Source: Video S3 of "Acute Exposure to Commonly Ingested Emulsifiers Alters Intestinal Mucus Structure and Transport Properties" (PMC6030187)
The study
The authors briefly expose intestinal mucus to two food emulsifiers, carboxymethylcellulose (CMC) and polysorbate 80 (Tween), and test its structure and how particles and bacteria move in it.

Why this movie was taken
It is one of six videos of E. coli MG1655 carrying a GFP plasmid. Bacteria were mixed with maleate buffer (control), 1% CMC or 1% Tween for 5 min, then added to buffer or to scraped pig small-intestinal mucus. The caption does not say which of the six combinations this is, and the frames carry no label. Single panel, widefield fluorescence: grey-white spots are fluorescent bacteria. Coloured circles and lines appear to be tracking overlays (ImageJ Mosaic), marking individual tracked bacteria and their paths; the colours only tell tracks apart. Recordings are described as about 20 s at 30 frames per second; many frames in this file are duplicates. No scale bar or clock.

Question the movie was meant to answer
How do the bacteria move in this condition, how fast and along what kind of paths, for comparison with the other emulsifier and medium combinations?

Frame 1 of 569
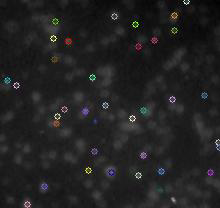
The system is a suspension of E. coli MG1655, rod-shaped cells a couple of micrometres long that make GFP from a plasmid, so each living cell is its own marker while its flagella stay unseen. In liquid, motile E. coli bundle several rotating flagella to swim in nearly straight runs, then reverse one or more motors to tumble and pick a new direction; cells not swimming only jiggle by Brownian motion and drift with the fluid. Intestinal mucus, a hydrated mesh of mucin glycoproteins, can hinder or trap swimmers. CMC, a long anionic polymer, thickens the medium and may alter the mesh, whereas Tween, a small nonionic surfactant, could act on mucus or on the cells themselves. The tracks will test how such exposure changes speed and path shape, though which combination this is remains unknown.

At the start, the bacteria are scattered through the field mostly as separate cells, about three dozen of them picked up for tracking. Many others appear as broad, faint blurs, so the population probably occupies a depth well beyond the focal plane; some larger hazy patches could be overlapping cells or small clumps. One cell near the lower edge is sharp enough to look elongated. No paths exist yet, so swimming cannot be told from diffusion or drift.

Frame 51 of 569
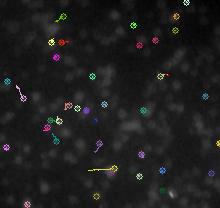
The population is splitting into a few cells that travel and a majority that barely leave their starting places. One tracked cell makes a nearly straight, steady run of about 3.7 lengths of the elongated cell near the lower edge, at just over two lengths per second, as expected for flagellar swimming. Right of centre, another probably keeps a similar pace the opposite way through broken tracks, covering about three lengths, so bulk flow alone cannot explain these paths. The elongated cell itself creeps nearly one length along its own axis, as weak thrust would produce. Speed also varies within tracks: one cell near the left margin creeps at first and then speeds up, another advances and then slows, and a third bends sharply, perhaps from a tumble or an obstacle.

Most other tracked cells only jitter, and the out-of-focus cells keep their positions. They could be held by a mucin mesh, attached to glass or simply non-motile; over about 1.7 s at most, Brownian motion alone would carry a free cell only about its own length. Short-lived tracks probably reflect cells crossing the focal plane or tracker dropouts. The medium remains unidentified.

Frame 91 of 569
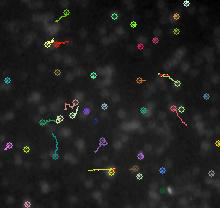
The cells that travel are switching between progress, pauses and turns, while the majority still jitter in place. The former long runner makes no further headway: its run ends beside a hazy cell that was already there. It may have stopped there, or left focus while the tracker jumped to that neighbour. Another cell comes into track right of centre and swims almost straight for about three lengths of the elongated cell in 1 s.

Above it, the swimmer that was heading across the field keeps its line for about another three lengths. As it passes the end of its old track a second cell takes over that track and swims the other way, gathering speed to about three lengths per second; two cells crossing explain this better than one reversal, because both are seen at once. Left of centre, a cell keeps advancing along a gently curved, slightly wavy path.

Other cells change course. One below centre advances, then hooks back, and a neighbour of the mid-left cells takes a zigzag path. Both could reflect tumbling, contact with obstacles or, for the shorter steps, diffusion. The cell near the left margin that had sped up now stalls, then drops out of tracking. The elongated cell creeps on for about half its length.

Because travellers head in different directions beside stationary cells, flagellar propulsion remains the best explanation for the longer paths. Stop-and-go motion would fit a mucin mesh, but does not establish one.

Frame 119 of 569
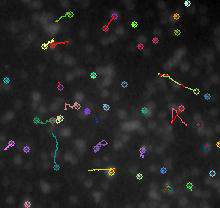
The travelling cells are diverging in path shape: some keep a heading while others turn back on themselves. The cell at upper right holds its direction and an even pace, adding about three lengths of the elongated cell in roughly 0.9 s. If that length is 2–3 µm, it swims at about 6–9 µm/s; the same strain averaged about 16 µm/s in buffer and 8 µm/s in pig intestinal mucus in a related study (PMC6303031), so drag is possible but not shown. The swimmer crossing the field the other way adds just over two lengths, and a cell left of centre starts an almost straight run, at right angles to it, of about the same distance. The gently curving cell also keeps advancing.

The runner right of centre instead turns sharply and moves back for about two lengths, consistent with a tumble or deflection. Its final jump lands on a neighbour already there, so it is probably a linking error, as may be the sudden path beside the stationary upper cell. The cell that hooked back below centre retraces almost to its start, gaining little net distance, as local confinement or repeated reorientation could produce. The elongated cell is partly covered by tracker marks at the end. Most others still jitter in place.

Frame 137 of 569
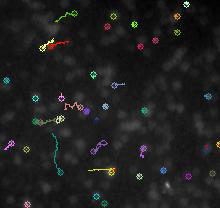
The bacteria are still split between slow swimmers and a majority held in place. Over about 0.6 s the swimmer crossing the field reaches the centre, moving in one direction for about one and a half lengths of the elongated cell; such persistence favours swimming over diffusion. A cell left of centre moves slightly farther, following almost the same route an earlier cell took toward the left margin. A mucin channel could guide both, but so could chance or a local current. The gently curving cell keeps its slow pace, about one and a half such lengths per second, well below the faster runs here.

The upper-right swimmer slows beside a stationary cell, then its track is lost; contact and leaving focus are both possible. The cell left of centre that set off at right angles to the cross-field swimmer continues one way through a broken track, so tracking understates some journeys. Stationary cells remain where the sudden jumps ended, supporting linking errors. The elongated cell is sharp again, nearly one length farther along its own axis than at 3 s, so its slow creep never stopped.

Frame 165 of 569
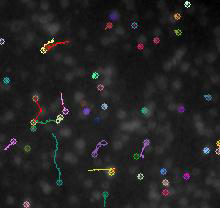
The motile cells keep steady paces, the quickest near two lengths of the elongated cell per second, and no faster run appears in roughly 0.9 s. The gently curving cell keeps its direction and pace, adding nearly one and a half lengths. The cell that came down from above its starting point covers about two lengths in regular steps, bending slightly. Two cells lower in the field advance less far in the opposite direction, while neighbours stay put, so uniform flow cannot explain these paths. Weak flagellar propulsion against drag is likely, though without a scale absolute speeds stay uncertain.

The track of the cross-field swimmer breaks at the centre, but a cell reappears about 0.5 s later on the same line where its earlier pace would place it, so it probably swam on. Left of centre, the two cells that took the same route meet; one then turns sharply away while the other stays put, and which is which cannot be told once their images overlap. That turn weakens the idea of a continuous guiding channel. The sudden angular path nearby joins a stationary cell to separate spots and is probably a linking error.

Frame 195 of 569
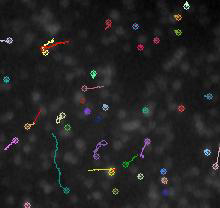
More cells come into track and travel beside the many that stay put. A cell at the left margin barely moves at first, then advances inward with growing steps, covering just over one length of the elongated cell; it may be breaking free, or may just be entering from outside the field. A cell below and right of centre sets off on a fairly steady oblique path of nearly two lengths. It first becomes detectable only here, so release from trapping and arrival from another depth are both possible.

The cross-field swimmer, now just above centre, continues almost straight for more than two lengths in roughly 1 s, while one near the right margin moves as far at a right angle to it. The gently curving cell bends off its heading but keeps swimming, without an obvious stop. The cell that turned off the leftward route continues for about one and a half lengths along its new heading before its track is lost, further weakening the guiding-channel idea; the one it left behind resumes the old direction more slowly. Most others still only jitter.

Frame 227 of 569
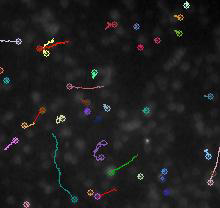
The swimmers hold a sustained, moderate pace. Over about 1 s, the cross-field swimmer, the right-margin cell and the one below and right of centre each advance more than two lengths of the elongated cell. The left-margin cell covers just over one but keeps its heading, supporting real propulsion. Their near-straight paths point different ways, arguing against a shared current; similar speeds would fit drag from the medium, though most cells still only jitter.

The gently curving cell settles onto its new oblique heading without slowing, while a cell below centre curls round again and gains little distance. The swimmer below and right of centre reaches a stationary neighbour, where one track vanishes, so contact, passing overhead or a swapped identity are all possible. Near the lower edge, a sudden path from a stationary cell could be a brief fast run, but a linking error is likelier. Another cell, now stationary, stays sharp after losing its track.

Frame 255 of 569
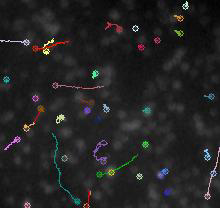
The swimmers keep their headings, and one gets past a cell that might have stopped it. The swimmer below and right of centre merges briefly with the image of the stationary neighbour, then emerges on the far side with hardly any loss of pace, while the neighbour stays put. That settles the earlier ambiguity in favour of passing: it probably slid by, or crossed above or below, without being captured.

The cross-field swimmer and the right-margin cell each add about two lengths of the elongated cell, nearly at right angles, in about 0.9 s. The left-margin cell covers just over one. The steadiness of these paths suggests sustained propulsion against drag.

The gently curving cell, so far persistent, creeps on briefly and then almost stops, as trapping, a tumble or a turn out of plane could cause. A cell near the top moves about one length along an arc. Near the lower edge, another abrupt path appears within 0.2 s, again probably a linking error. Most cells still jitter.

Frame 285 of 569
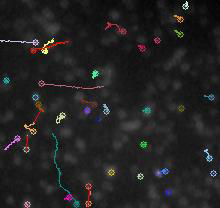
Most of the swimmers remain powered while one stays stopped. The cell that passed its stationary neighbour keeps nearly its earlier pace, adding a little over one length of the elongated cell in 0.7 s, and then its track vanishes; an abrupt loss without slowing suggests that it left focus rather than being trapped. The gently curving cell stays put for the whole second, so its stop is more than a momentary pause, though not necessarily permanent.

The cross-field swimmer adds about two lengths, while the left-margin cell advances just over one almost the opposite way; their opposed headings again favour flagellar propulsion over flow. The right-margin cell swims out past the lower edge. In the mid-left group, one cell turns back from its earlier heading and moves about one length, as a tumble or an obstacle could produce. The abrupt path below it lands on a hazy cell already present, so it is probably a linking error. Most others still jitter.

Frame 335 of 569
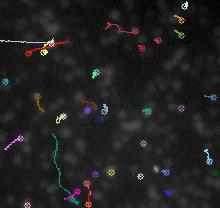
Persistent swimming continues, and more cells shift from hovering to travelling. The cell near the top that had moved along an arc now runs almost straight for about one and a half lengths of the elongated cell at an even pace. A neighbour of the gently curving cell creeps steadily for nearly as far, crossing that cell's old path. The gently curving cell itself backs off by about one length, so its halt was not permanent capture. Left of centre, a cell that had been edging along starts to speed up in the last 0.3 s. Their different headings point to renewed propulsion or release from local hindrance more than to flow.

The left-margin cell advances just over two lengths with little change of pace. The cross-field swimmer adds about three more and nears the left margin before its track vanishes. Pieced together from broken tracks, it appears to have swum about 23 lengths nearly straight in 10.7 s, at about two lengths per second, the longest run so far. In the mid-left group, one track ends on a hazy cell already there, so contact and swapped identity are both possible. Most others still jitter, some under new tracks in unchanged positions, so a lost track often does not mean a departed cell.

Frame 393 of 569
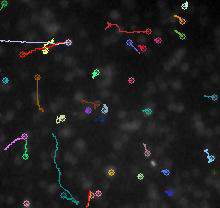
More of the cells that had looked parked now swim, so part of this population is motile but hindered or intermittently active. Left of centre, the cell that had begun to speed up swims straight for nearly three lengths of the elongated cell, at about two per second, then slows almost to a halt. It leaves behind a separate stationary cell beside its path.

The elongated cell goes on creeping, about one length along its long axis in 1.9 s, as weak flagellar thrust would produce; this is the same slow pace it has kept from the start. A formerly jittering neighbour travels one and a half lengths the opposite way, toward it, arguing against shared flow.

The gently curving cell resumes, heading almost back the way it came, which strengthens the case against permanent capture. A tumble could explain this; jammed E. coli can also back out by reversing (PMC7326100), though flagella are unseen here.

The left-margin and near-top cells keep steady headings over roughly 1.9 s, each covering about two lengths, while another cell creeps the opposite way beside the first. A mid-left cell moves steadily for just over two lengths, then stops. The swimmer that crossed the gently curving cell's path loses its track. Many others still only jitter, and the medium remains unidentified.

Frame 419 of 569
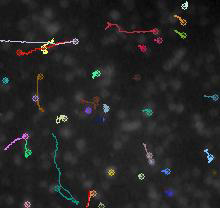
The swimmers keep going under weak but sustained propulsion, and reversal proves to be a real escape rather than a brief recoil. The gently curving cell backs away for more than one length of the elongated cell in about 0.9 s and comes close to its outbound route. A tumble or flagellar-bundle reversal could explain this; a reusable path through a mesh is possible but unproven.

The left-margin and near-top cells each hold course for about one length. Near the lower edge, probably one cell, seen through a broken track, covers nearly two lengths, faster than these neighbours. Another below the near-top cell advances through three short tracks before detection is lost, so track breaks again hide continuous travel. The elongated cell and its oncoming neighbour draw closer, while a mid-left cell stops advancing and hooks back.

Left of centre, the cell that ran straight now barely moves, while the stationary cell beside its path is repeatedly redetected. Most others still jitter.

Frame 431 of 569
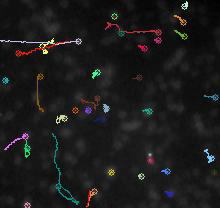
The slow swimmers keep their pace, and no new behaviour emerges in this short step of about 0.4 s. The left-margin and near-top cells each advance nearly half a length of the elongated cell on unchanged headings, and the gently curving cell still backs away, though more slowly. A cell lower on the left, which had already curled round, now returns steadily along its own path for about half a length. Such retracing recalls the gently curving cell and could reflect a tumble or bundle reversal, although diffusion could also contribute over this distance.

The neighbour approaching the elongated cell has nearly stopped just short of it. Its track then vanishes while its fluorescence remains in place, so that cell has not departed. Contact, local hindrance or a pause could explain the halt.

Left of centre, the cell that ran straight makes no further headway, so its pause continues. Most other cells still only jitter.

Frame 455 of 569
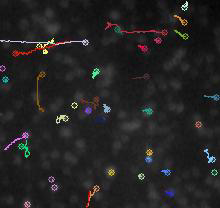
The slow swimmers keep up their thrust, and two quieter cells now make sustained progress. The left-margin and near-top cells each add about one length of the elongated cell in roughly 0.8 s, matched by a cell right of centre that moves steadily on an almost straight course. Another slow swimmer, the one that had come from below the near-top cell through broken tracks, goes on nearly straight for slightly less, crossing that cell's earlier arc at a steep angle. These different headings again favour propulsion over flow. The elongated cell and its former oncoming neighbour now lie side by side, neither visibly pushing the other back.

The lower-left cell that had been retracing its path first hovers, then moves sideways off it for most of a length in the last 0.3 s or so, perhaps after a tumble. The gently curving cell also leaves its outbound line before its track vanishes. Two nearby detections follow, one where it could have swum on; the other may be a hazy neighbour, so its identity is uncertain and nothing here shows division. Most other cells still jitter in place.

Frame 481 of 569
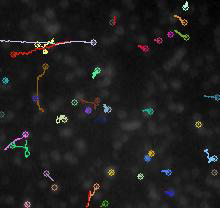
The swimmers keep up slow, steady propulsion, and turning is part of it: the lower-left cell holds its sideways heading for more than one length of the elongated cell in roughly 0.9 s, so its turn began a sustained new run rather than a random step. The left-margin cell covers a similar distance. The near-top cell's track is lost, but a cell reappears just ahead at about its expected place, so it probably swam on. The cell right of centre advances about half a length before detection fails. At the lower edge a faster cell enters, making nearly one length in its first 0.3 s.

Left of centre, the cell that had paused after its straight run moves off obliquely for about one length at a steady pace, so its stop was temporary and its renewed motion probably powered.

Farther down on the left, one of two neighbouring detections leaves obliquely while the other stays put. If this is where the gently curving cell was lost, the mover is its likelier continuation. Most others still jitter.

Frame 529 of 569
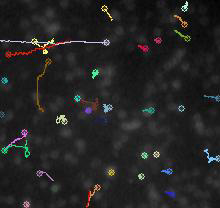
The population keeps mixing sustained swimming, turns and stalls. Over about 1.6 s, the left-margin cell advances nearly two lengths of the elongated cell without slowing, while a cell beside its route creeps the opposite way. A swimmer near the top moves almost straight about as far; its path continues the line of the one that crossed the near-top cell's arc, so it is probably the same cell, again under slow, powered motion.

The cell near the lower edge swims two to three times faster, covering about three lengths in roughly 1.1 s through a break in its track before detection is lost, so not every swimmer is limited to the slow pace.

The likely continuation of the gently curving cell turns sideways, then slows. The lower-left cell also nearly stops after just over one more length, as does the cell left of centre after a smaller advance. Tumbling, obstruction or movement in depth could each contribute. In the lower right, the elongated cell and the neighbour it met move apart on their original headings, so the two have passed each other; nothing here shows division. Most others still jitter.

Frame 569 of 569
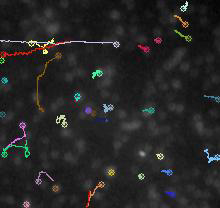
The swimmers end the movie as they behaved throughout, alternating slow propulsion, turns and stalls. Even the long-persistent left-margin cell now loses speed: it keeps its former pace for about 0.7 s, then drops to roughly half that speed as its path bends slightly. The cell beside its route still creeps the opposite way, and the swimmer near the top leaves past the upper edge. The cell left of centre that had run straight and stalled sets off obliquely again for more than one and a half lengths of the elongated cell. The likely continuation of the gently curving cell turns through another right angle, then stops within about 0.7 s.

In the lower right, the elongated cell and the neighbour it passed separate further; the elongated one stays sharp after losing its track. Most others still jitter, and the hazy cells lie where they lay at the start, as cells stuck to a surface or held in a mesh would.

Overall, opposed headings and resumed motion show a partly motile, slow population with only rare faster runs. Mucin hindrance or polymer drag could explain this, as could weak motility or attachment to glass; this movie alone cannot identify the condition.

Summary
GFP-filled E. coli are seen driving themselves with unseen flagella through an unidentified medium. By 1.7 s the population had split into a few travellers and many near-stationary cells, and by 4 s the fastest runs covered about three cell lengths in 0.9 s. From then on most swimmers kept one to two and a half lengths per second. One of them, pieced together from broken tracks, crossed most of the field nearly straight between 0.4 and 11 s. Another entered at the left margin at about 5.3 s and swam almost straight across half the field by 18.9 s, while a cell beside it crept the opposite way. A curving cell stopped by 8.5 s, began backing away at about 10 s and by 13.9 s lay close to its outbound route. The elongated cell crept on, apparently throughout, at under half a length per second and slipped past an oncoming neighbour.

The blurred cells kept their places for all 19 s, whereas many of the sharper "jittering" cells on the right drifted slowly in a common direction.

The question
Partly. The cells move heterogeneously. About a quarter of the cells tracked for at least 1.7 s typically move more than one length in a second; their speeds are mostly 1–2.4 lengths per second (about 2–7 µm/s if a cell is 2–3 µm long), with brief runs near three (frames 91, 119, 529). Paths range from nearly straight (frames 285, 335, 569) to curved, reversing or stalling (frames 285, 431). Opposed neighbouring paths support propulsion over uniform flow. Absolute speeds remain uncertain without a scale, and linking errors and lost tracks distort some paths.

Measured the same way, about 90% of cells exceed one length per second in companion Videos S1 and S5, about 55% in S6, and fewer than 10% in S2 and S4. This condition therefore supports more swimming than the two slowest but far less than the two freest. For comparison, GFP-labelled MG1655 averaged about 16 µm/s in buffer and 8 µm/s in pig intestinal mucus in a related study (PMC6303031). With unlabelled conditions and one movie of each, no effect of emulsifier or mucus can be inferred.

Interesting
Near-retracing: the curving cell backs out close to its own route (frames 285–431). It may have reversed its flagellar bundle at an obstacle, as jammed E. coli can (PMC7326100), or reused a passage. Confidence is moderate for the reversal and low for the cause. Labelled flagella and stained mucin would separate these.

Long runs: the left-margin cell goes more than 13 s without a sharp turn, and the cross-field swimmer probably nearly 11 s, whereas E. coli in plain buffer run for only about 0.9 s between tumbles. Dilute CMC lengthened runs to about 3.5 s in other work (PMC4938119), so a viscous medium could contribute; tumbles may be rare, or the surroundings may stop them from reorienting the cell. Confidence is moderate, from two cells, one stitched across track breaks. Three-dimensional tracking of wild-type and non-tumbling cheY mutants in each medium would test this.

Shared creep: several slow cells on the right shift one to two lengths the same way by frame 569, while a sharp cell below centre and the hazy ones stay put. The medium may be flowing or relaxing at some depths, with other cells attached. I am fairly confident of the drift, not its cause. Passive beads and non-flagellated cells, imaged at several depths, would measure it and allow its subtraction from swimming speeds.

